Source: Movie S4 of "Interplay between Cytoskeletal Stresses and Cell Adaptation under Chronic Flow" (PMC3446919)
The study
The authors grow MDCK cells (dog kidney epithelial line) in a fibronectin-coated microfluidic channel, and use a FRET tension sensor built into the actin cross-linker α-actinin to follow cytoskeletal stress and actin organisation with and without fluid shear stress, and with blockers of mechanosensitive channels.

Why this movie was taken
It is the no-flow (static) condition, for comparison with cells under flow. The cell expresses actinin-sstFRET (donor Cerulean, acceptor Venus, joined by a spectrin repeat and inserted in the middle of α-actinin). A single panel shows the acceptor/donor ratio in a 16-colour map on a black background: warm colours (red) mean a higher ratio, i.e. lower tension in α-actinin; cool colours (blue) mean a lower ratio, i.e. higher tension. Widefield fluorescence, 63× oil objective. Images every 3 min; the caption says 3 h in total, but the file has 51 frames, which at that interval is about 2.5 h. No clock or scale bar is visible in the frames supplied.

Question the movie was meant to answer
How does α-actinin tension, shown by the FRET ratio across the cell, behave over time when no flow is applied?

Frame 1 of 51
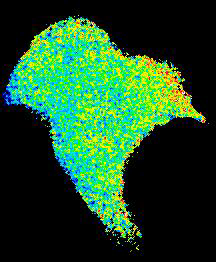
This is a single MDCK epithelial cell, with no neighbours in view, pulling on a fibronectin-coated floor through its own actomyosin. α-Actinin cross-links actin filaments in stress fibres and the cortex, and integrin adhesions pass the myosin-generated pull to the substrate. The sensor sits in the middle of α-actinin: when filaments pull on it, its spectrin repeat extends, Cerulean and Venus separate, and the acceptor/donor ratio falls. With no flow applied, the movie asks how this internally generated load varies over hours, as a baseline for cells under shear.

The cell is already well spread and irregularly polarised, with a broad rounded lobe, a long tapering arm, a shorter pointed process, and opposite the process an extension that runs out of the recorded field, so its sharp end is the cut and not its tip. Concave margins between these extensions suggest a contractile cortex held by adhesions, which are not resolved here; the donor-channel movie of this same cell (Movie S3) shows an α-actinin-rich bundle along the arc beneath the process. Most of the body reports intermediate tension. The ratio is lowest in the cut extension and along the adjoining flank of the arm, and highest near the base of the process. This reads as a load difference, but the lowest values form a strip beside the field edge, and this study's other ratio movies slope the same way across the field, so part of it is probably optical. Pixel-scale speckle is probably noise.

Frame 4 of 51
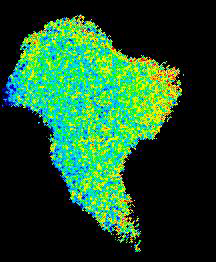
The cell lets go of its pointed process and rebuilds that side as a broad, blunt lobe, all without flow. The process is gone within one 3-min interval, which is probably adhesion failure at its tip followed by elastic and myosin-driven recoil; the release itself is not seen. The outer part of the concave edge beneath it disappears at the same time and fills outward over the next two intervals. The donor-channel movie of this cell (Movie S3) shows the α-actinin-rich bundle along that arc fading over the same 9 min, which supports the idea that tip anchorage held the arc under tension. The new bulge probably reflects actin-driven spreading, though cytoplasm pushed back by the recoil could contribute. The tapering arm also widens along its outer flank, and a small shoulder swells on the rounded lobe.

The FRET ratio changes much less than shape. The remodelling lobe keeps its high ratio, already present before retraction, while the extension cut by the field edge stays low and the body's mean ratio does not move beyond its frame-to-frame scatter. Losing one anchor therefore did not visibly reset α-actinin tension across the cell, although dispersal of one local bundle would be easy to miss in the noise.

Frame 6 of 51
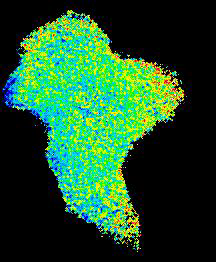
The cell is now widening its tapering arm while keeping the far tip in place. Over these 6 min the arm's outer flank advances in both intervals, filling the lower arm into a broader trunk, while its inner concave margin stays nearly fixed and becomes smoother. This probably reflects actin-driven spreading on the outer side, against an actomyosin-tensed edge held near the tip on the other. The rounded lobe also pushes its crest outward slightly. The remodelled lobe, blunt before, narrows to a wedge as its lower shoulder draws in and its apex edges forward, so it is reshaping rather than spreading uniformly; the visible cell area still grows by about 3%.

α-Actinin tension does not follow this spreading. The ratio stays lowest in the extension cut by the field edge and highest in the wedge, and neither region changes by more than its frame-to-frame scatter. The side-to-side pattern therefore survives the reshaping, as either a stable difference in load or a fixed optical slope would. Ratios at the arm's sparse, thin tip are too noisy to interpret.

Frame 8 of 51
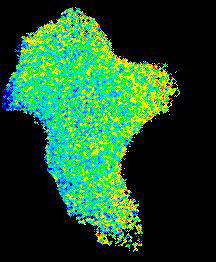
The cell shifts its spreading from the arm's flank to its tip, while the wedge stops advancing and draws back slightly. The arm's end still tapers after the first 3 min, then broadens into a blunt, patchy sheet. This is probably a thin lamellipodium, since so little sensor lies in the light path that many pixels drop out. The wedge's apex and lower shoulder recede a little in each interval and its rim becomes ragged. That suggests the edge is thinning or weakly attached rather than snapping free as the earlier process did, though signal near the display threshold could exaggerate the loss. The rounded lobe pushes out a small bump at its crest.

The side-to-side ratio pattern holds: lowest in the extension where the field edge cuts it, highest in the wedge. Low tension in the wedge thus accompanies both advance and withdrawal, so it does not simply mark protrusion. The wedge is also one of the thinnest parts of the cell, where background raises the ratio most easily, and values in its ragged rim and the new sheet are unreliable.

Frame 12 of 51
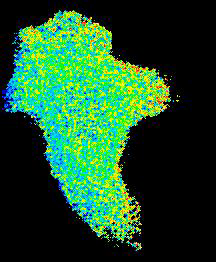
The cell fails to keep its newest spreading and consolidates. The arm's thin sheet does not become a lasting lamellipodium: over these 12 min its outer corner draws in and the arm tapers again, along a smoother outer flank, to a narrow tip near the same site. The wedge also loses its ragged front and upper shoulder, and the arc beneath it cuts deeper. Isolated specks beyond its shortened edge could be retraction fibres or membrane too thin to display. Myosin pull on weakly attached edges probably outweighs actin protrusion there, and the visible area falls by about 4%. The donor-channel movie (Movie S3) shows the α-actinin-rich bundle becoming distinct again along the arm's inner arc, as expected if that edge is re-tensing after the lost process. Meanwhile the rounded lobe's crest flattens as both shoulders push outward, so withdrawal is local rather than whole-cell contraction.

The ratio stays lowest where the field edge cuts the extension, whose anchorage cannot be judged because its tip is out of view, and the shrinking wedge keeps its high ratio. The pattern thus outlasts the protrusions, and ratio changes between frames show no clear trend.

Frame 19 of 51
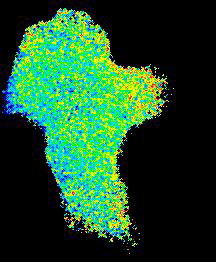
The cell is shifting the end of its long arm toward the outer flank, so the consolidation around the old tip was temporary. Over about 21 min the outer side spreads first, pushing out a new corner that turns the taper into a blunt end. The inner side near the tip then draws in, mostly in the last few minutes, leaving sparse, possibly fibre-like remnants. Probably actin protrusion builds new adhesions on the outer side while old ones weaken and myosin pulls that edge in; adhesion turnover itself is not visible. The wedge only extends and withdraws its ragged rim, and the rounded lobe loses its square outer shoulder. Where the extension leaves the recorded field the cell grows wider, so it is probably also spreading out of view.

α-Actinin reports its highest tension beside the field edge and its lowest in the wedge. The lobe's outer shoulder and the new arm corner face roughly the same way as the cut extension yet report mixed ratios, which argues against simple channel misregistration, although thin edges remain noisy.

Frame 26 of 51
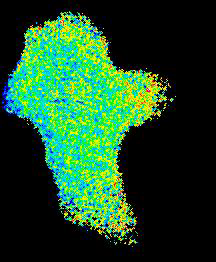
The cell refills the inner side of the arm just above its tip while keeping the outer corner, so the end becomes a broad oblique front. The inner flank moves back out about 9 min into this interval and stays out. The very tip is not reoccupied for good: its patchy sheet comes and goes, is densest just before the end and is sparse again in the last frame. The outer corner advances and withdraws around much the same place. Actin protrusion probably resumes on surviving adhesions or retraction fibres without building a firm new hold, though adhesions remain unseen. The rounded lobe regains its square shoulder as the flank between it and the cut extension becomes concave, as expected for a contractile edge between anchored regions.

The ratio remains lowest beside the field edge and high in the wedge and the refilled inner side. Across the arm it climbs steadily from outer to inner flank rather than only at the rims, so edge misregistration cannot be the whole cause; a real load gradient or a smooth optical slope could be. No cell-wide tension trend accompanies the reshaping.

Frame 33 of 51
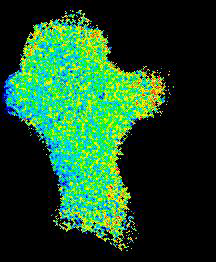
The cell is drawing in the arm's outer flank while pushing out a small foot at its end. The foot's thin sheet starts to fill in after the first few frames and has about doubled its earlier coverage by 12 min into the interval; over the last two intervals it flares outward, leaving a concave edge between it and the cut extension. This probably reflects a contractile edge suspended between two attached regions. Specks just outside the upper flank at the end may be retraction fibres or membrane too thin to display. The oblique front persists, although the inner tip thins midway and recovers, so neither end of the front is firmly established yet.

The notch above the cut extension deepens, which makes the part still in view look like a knob, while the rounded lobe's outer shoulder rounds off again. The ratio is still lowest beside the field edge and highest in the wedge. The lobe's flank above the notch reports lower tension despite facing roughly the same way, a further argument against simple misregistration. Local reshaping thus continues without visibly resetting tension across the cell.

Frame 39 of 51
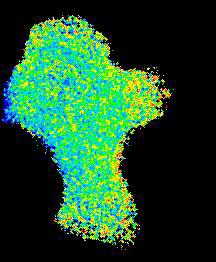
The cell keeps the arm's new foot and draws in the flank behind it, turning the trunk into a waisted column with a flared end. The foot fills in within the first 3 min and then holds over these 18 min with a patchy edge, so it now looks more established. The outer flank becomes a smooth arc between the foot and the cut extension, as expected if new adhesions anchor a contractile edge. As the outer end fills, the arm's front becomes less oblique. The notch above the cut extension fills within one interval and mostly stays filled, and the extension's lower margin also spreads toward the arm, so the cell broadens where it leaves the recorded field.

The ratio is still low along the outer flank and high at the thin rim of the opposite concave margin. The donor-channel movie (Movie S3) shows an α-actinin-rich bundle lining that inner arc, with no such bundle on the outer one. The bundle itself reports about the same tension as the cell body; the high ratios lie in the thin membrane outside it. Similar curvature with opposite readings therefore says little about load in the two edges. Ratios show no sustained cell-wide trend.

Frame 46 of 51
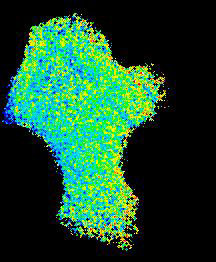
The cell mostly holds its existing footholds over these 21 min, with its main adjustment on the lobe's flank above the cut extension. That edge gradually draws in while the extension's lower margin stays put, so the part in view narrows and looks more pointed. Myosin pull on a weakly attached edge would explain this, and it means the filling of the notch I described last time did not become lasting spreading. The wedge also recedes slightly. The arm's foot persists with a ragged rim, supporting the idea that it is now anchored, while a small shoulder forms on the arm's inner side near the tip.

The side-to-side pattern is unchanged, with low ratios along the outer arm and beside the field edge and high ones in the wedge. What changes is the level: in the last three frames the ratio of the whole body slips just below its earlier range, by about a tenth of one colour step, and the wedge falls with it. That would mean slightly more α-actinin tension throughout the cell, but it is too small and brief to call yet. Without flow, the pattern has outlasted repeated edge remodelling.

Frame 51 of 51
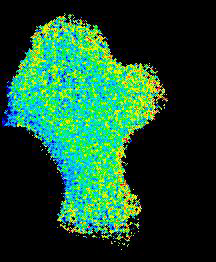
The cell keeps its main footholds and squares off the end of the arm. Over these 15 min the inner tip looks sparser while the outer foot persists, but donor signal there hardly falls (Movie S3, same cell), so thinning near the display threshold fits better than a true release. The nearby inner shoulder becomes a denser bulge only in the last interval, too late to call lasting spreading. The wedge smooths to a rounder rim without advancing, and the lobe's outer shoulder trims inward at the end.

α-Actinin again reports its highest tension beside the field edge and along the arm's outer flank, where the ratio drops further in the last three frames. The wedge's high ratios flicker at the rim but do not return to their earlier level. The body's mean ratio stays low too, about a fifth of a colour step below the first frames and about four times the frame-to-frame scatter. The late fall seen last time has therefore lasted: either tension rises slightly across the cell or the acceptor is bleaching, since the donor stays equally bright. Over about 2.5 h without flow, this cell repeatedly reshapes its edges while its side-to-side pattern persists and its overall ratio declines only slightly.

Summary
A lone, unsheared MDCK cell balances actin-driven spreading against myosin pull on its adhesions. Actinin-sstFRET reports load on the α-actinin cross-linking its actin. The pointed process was lost within the first 3 min and that side rebuilt as a blunt lobe, then a wedge. The long arm widened and, by 21 min, spread a thin sheet at its tip, which had withdrawn by 33 min; visible area rose about 6% and fell back. The arm gained an outer corner by 54 min and refilled the inner side above its tip by about 63 min. A new foot filled in by about 87 min and flared by 96 min, and by 114 min the flank behind it had become a concave arc, giving a waisted arm that lasted to 150 min. One extension runs out of the recorded field: its sharp corner is the cut, so its tip, anchorage and movement are unknown. The side-to-side ratio pattern lasted throughout, and the whole-cell ratio fell slightly near the end. Protrusion, adhesion and myosin activity are inferred, not seen.

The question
Partly answered. Without flow, the FRET ratio keeps a stable spatial pattern: low along the arm's outer flank and in the cut extension, intermediate in the body, high in the wedge, through large shape changes (frames 1, 8, 19, 39 and 51). Losing the process did not visibly reset it (frame 4). The body's mean ratio changes little for about 2 h, then falls to about a fifth of a colour step below its starting level, with steady donor brightness. On the same colour scale, the sheared cell of Movie S2 rises by nearly a whole step and returns, if the two palettes are calibrated alike. So static tension is nearly steady, with a slight late rise or acceptor bleaching.

How much of the spatial pattern is load is less certain. Channel misregistration is about one pixel or less and mostly along the arm's length, too little to make the gradient across the arm. But Movies S2 and S6 slope the same way across the field, even before flow, which suggests uneven background or illumination. The lowest ratios form a strip along the field edge, and thin regions such as the wedge read high. This is one cell.

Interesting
First, the arm's inner arc carries an α-actinin-rich bundle in the donor movie of this cell (Movie S3). It fades in the 9 min after the process is lost, is distinct again by about 33 min and lasts to the end, yet it reports about the same ratio as the cell body. The bundle may recruit more cross-linkers as load rises, keeping load per α-actinin constant. Confidence is good for the bundle, low for the reason. Image myosin with the sensor and apply blebbistatin.

Second, the late fall in ratio is shared by body, wedge and lobe (frames 44 to 51). A cell-wide rise in tension or acceptor bleaching would both do this. Confidence is good for the fall, low for its cause. Measure directly excited acceptor, and repeat with a tension-insensitive control sensor.

Third, the nucleus, visible only in Movie S3, moves steadily from the arm's base toward the rounded lobe by about two thirds of its own length, while the ratio pattern stays put. Unequal actomyosin pull may position it, and the cell may be starting to migrate past the field edge. Confidence is high for the movement, low for the cause. Film a wider field with the nucleus labelled, and turn the sample to separate a tension gradient from an optical one.

